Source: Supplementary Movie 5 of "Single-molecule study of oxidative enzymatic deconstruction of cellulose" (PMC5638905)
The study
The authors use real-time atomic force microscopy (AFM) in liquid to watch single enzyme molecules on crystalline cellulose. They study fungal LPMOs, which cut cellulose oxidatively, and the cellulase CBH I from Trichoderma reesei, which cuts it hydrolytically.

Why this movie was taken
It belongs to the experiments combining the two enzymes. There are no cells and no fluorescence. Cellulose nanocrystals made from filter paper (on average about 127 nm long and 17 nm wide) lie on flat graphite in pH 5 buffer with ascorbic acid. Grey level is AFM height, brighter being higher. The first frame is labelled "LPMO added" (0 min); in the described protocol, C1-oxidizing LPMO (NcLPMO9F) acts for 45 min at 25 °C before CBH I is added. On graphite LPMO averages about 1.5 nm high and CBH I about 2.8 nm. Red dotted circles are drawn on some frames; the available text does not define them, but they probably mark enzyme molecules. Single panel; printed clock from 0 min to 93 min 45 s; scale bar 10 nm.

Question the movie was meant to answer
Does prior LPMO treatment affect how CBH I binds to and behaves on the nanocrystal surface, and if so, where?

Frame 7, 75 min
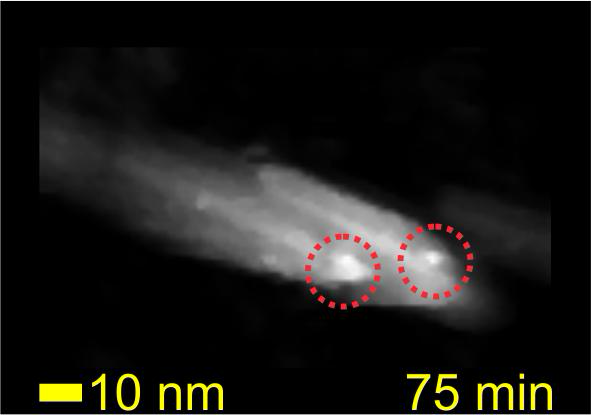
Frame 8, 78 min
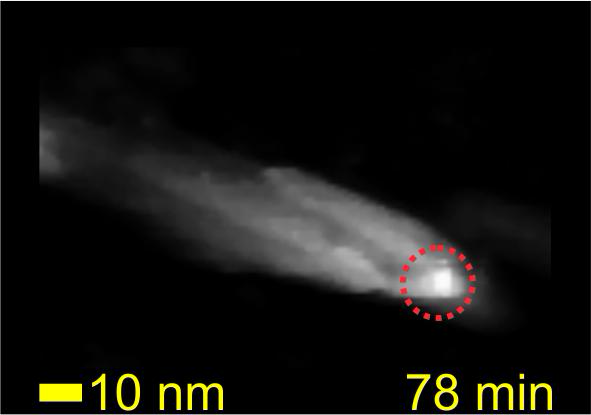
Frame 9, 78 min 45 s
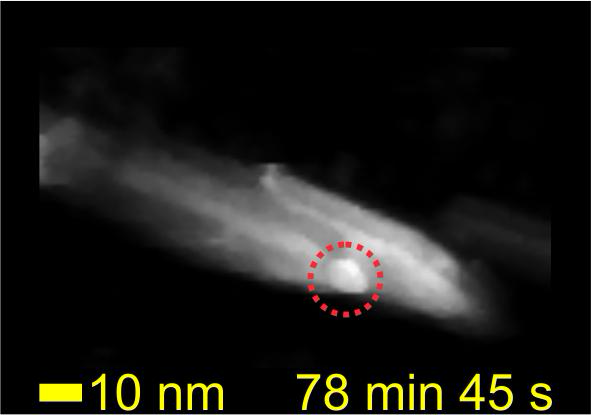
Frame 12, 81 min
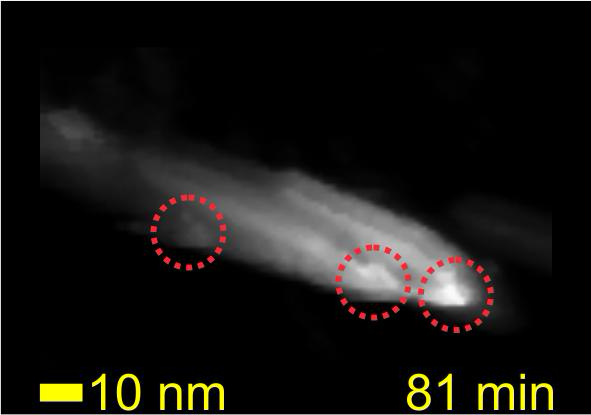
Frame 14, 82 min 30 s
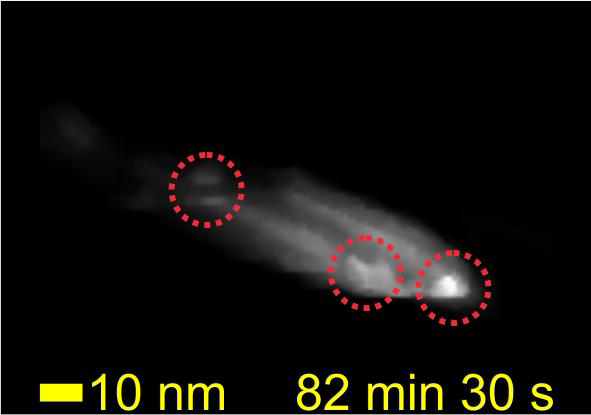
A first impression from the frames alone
The favoured groove site lies against a step that becomes obvious only after CBH I is added. Seen: the taller crystallite's far edge shows at most a slight kink at 0-48 min. From 75 min it has a clear shoulder, as if an upper slab ends there about 45-50 nm behind the tip. A bright spot sits on it at 78 min 45 s, the large cluster lands beside it at 85 min 30 s, and an unmarked bump stays there from about 88 min 30 s to 93 min. Inference: the 'interior' groove site may really be a chain-end site at the rear edge of that slab, either lost surface layers exposing a step or protein building up on an old kink. This would change the contrast between end binding and body binding.

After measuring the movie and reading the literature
Cellulose edge step sharpens after enzyme added
On one cellulose nanocrystal a faint edge kink is a clear step in the first picture after the cellulase CBH I was added, but the contrast-stretched movie cannot show whether cellulose was removed, protein piled up, the probe became blunter or the crystal shifted.

Cellobiohydrolases start from chain ends, so a step on a nanocrystal would matter if enzymes gathered there. The first reader saw such a step on the taller crystallite after CBH I was added and suggested that the busy "groove" site is really an end site. The tests that would decide this, calibrated heights, inactive CBH I, LPMO alone through the 48-75 min gap and washing, cannot be run on this movie, and it shows one crystal.

The step itself is in the pixels. Only three distinct images precede CBH I. After registration, all three have an edge inset near 1.7 nm and a rear shelf at 0.63-0.78 of the adjacent ridge; in 7 of 7 images from frames 7-13 these are 3.3-5.1 nm and 0.39-0.50. It is not new: a weaker kink, barely above its surroundings, lies at about the same place in all three early images, about 55 nm behind the tip. The change is present at 75 min and does not clearly grow.

The cause is open. Contrast was enhanced and every frame peaks at full white. No monotone grey change turned an early image into the late one; the shelf stayed 34-40 grey levels too bright. Simulated probe blunting reproduced the inset and part of the slope but not the low shelf. Against loss of cellulose, the front became 2-4 nm wider and the groove shallower, and the shelf was not clearly lower relative to the neighbouring fibril. I favour an old kink accentuated by broadening in front plus some relative lowering behind (about 0.5); cellulose loss alone 0.2, tip or protein alone 0.15, movement 0.1.

Material does appear on the corner: 11 of 11 frames from 19 to 29, and frames 7, 9 and 15, exceed the control edge clearly. Frames 8, 10 and 14 have the step with little or no bump, so the step is not just the bump. Marked enzyme sites come within 12 nm of the corner in 10 of 12 frames from frame 18 and 0 of 11 before, but within 8 nm in only 2 of 12. The step was therefore visible for about ten minutes before lasting occupancy nearby. No chain end is resolved.

None of the five other movies crosses CBH I addition. The text read and Figs 1, 3 and Supplementary Figs 3-5 do not report this step. Internally ending fibrils and directed ablation of surface fibrils by T. reesei cellulases are described elsewhere, as is layer-by-layer thinning. At best this is one small case of that kind.

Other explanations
1. Cellulose loss alone behind the slab: about 0.2. For: rear deficit that remap and dilation do not reproduce. Against: kink already there; outline grew ahead of it; neighbour-normalised shelf not clearly lower; no clear change 75-84 min. Layer counting not possible in stretched grey.
2. Tip change or protein coating alone on an old kink: about 0.15. For: wider front, shallower groove, inset reproduced by dilation, added material on the corner. Against: rear ratio not reproduced; step strong in frames 8, 10 and 14 when little or no bump is present. A double tip fitted worse (shoulder residual 11.5-13 against 7.2-8.3 for the better dilation fits).
3. Crystallites rolled or slid in the gap: about 0.1. For: near-side notch 29-32 nm behind the tip early, about 19-25 nm in frames 10-16. Against: enzyme spots sit there and the measure is unstable (frame 9: 35 nm).
4. Pure display contrast: below 0.05, by the remap test.
5. The groove site is a chain-end site at this step: untested. Against a tight link: circled site within 8 nm of the corner in 2 of 12 frames from frame 18 and 0 of 11 before, although the step was already clear. For a loose link: within 12 nm in 10 of 12, plus the unmarked bump on the corner.

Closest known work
Nearest opened: PMC8576811 (keyword passages). Same: fibrils ending within a bundle appear as sudden, locally restricted drops in height, and T. reesei cellulases remove surface fibrils by directed ablation, thinning the fibre. Differs: bacterial cellulose, full cellulase system, no LPMO. Left as new: only one LPMO-pretreated plant nanocrystal on which an edge kink is sharper after CBH I and enzyme later sits within about 12 nm of it.
PMC13010264 (opened): lateral peeling and layer-by-layer ablation by cellulases; bacterial cellulose.
PMC5815216 (opened): LPMO plus CBH I on bacterial cellulose; height and width first rise slightly (attributed to binding), later height falls and width rises as the ribbon splits; hours, larger ribbons.
PMC4828794 (not opened; search opening only): CBH I peeling of microfibrils.

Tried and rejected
First registration script gave no output; replaced by grid search. Edge inset at 25% of the wider front plateau gave larger insets, with frame 5 (4.0 nm) nearer the late ones; replaced by a slab-normalised threshold. Display remap rejected; double tip fitted worse; simple dilation explains part. Poor resolution in early frames: not supported by frames 1 and 3 (edge width 1.9, 1.6 nm against 1.7-2.2 nm in frames 7-13), but frame 5 was 3.6 nm. Shoulder retreat: steepest point jumps about 4 nm between frames 9 and 10, no steady trend. "Step is only the bump" rejected by frames 8, 10, 14. Tight co-location of enzyme and corner not supported (2 of 12 within 8 nm); no random-placement test was made. Grey to nm not attempted.

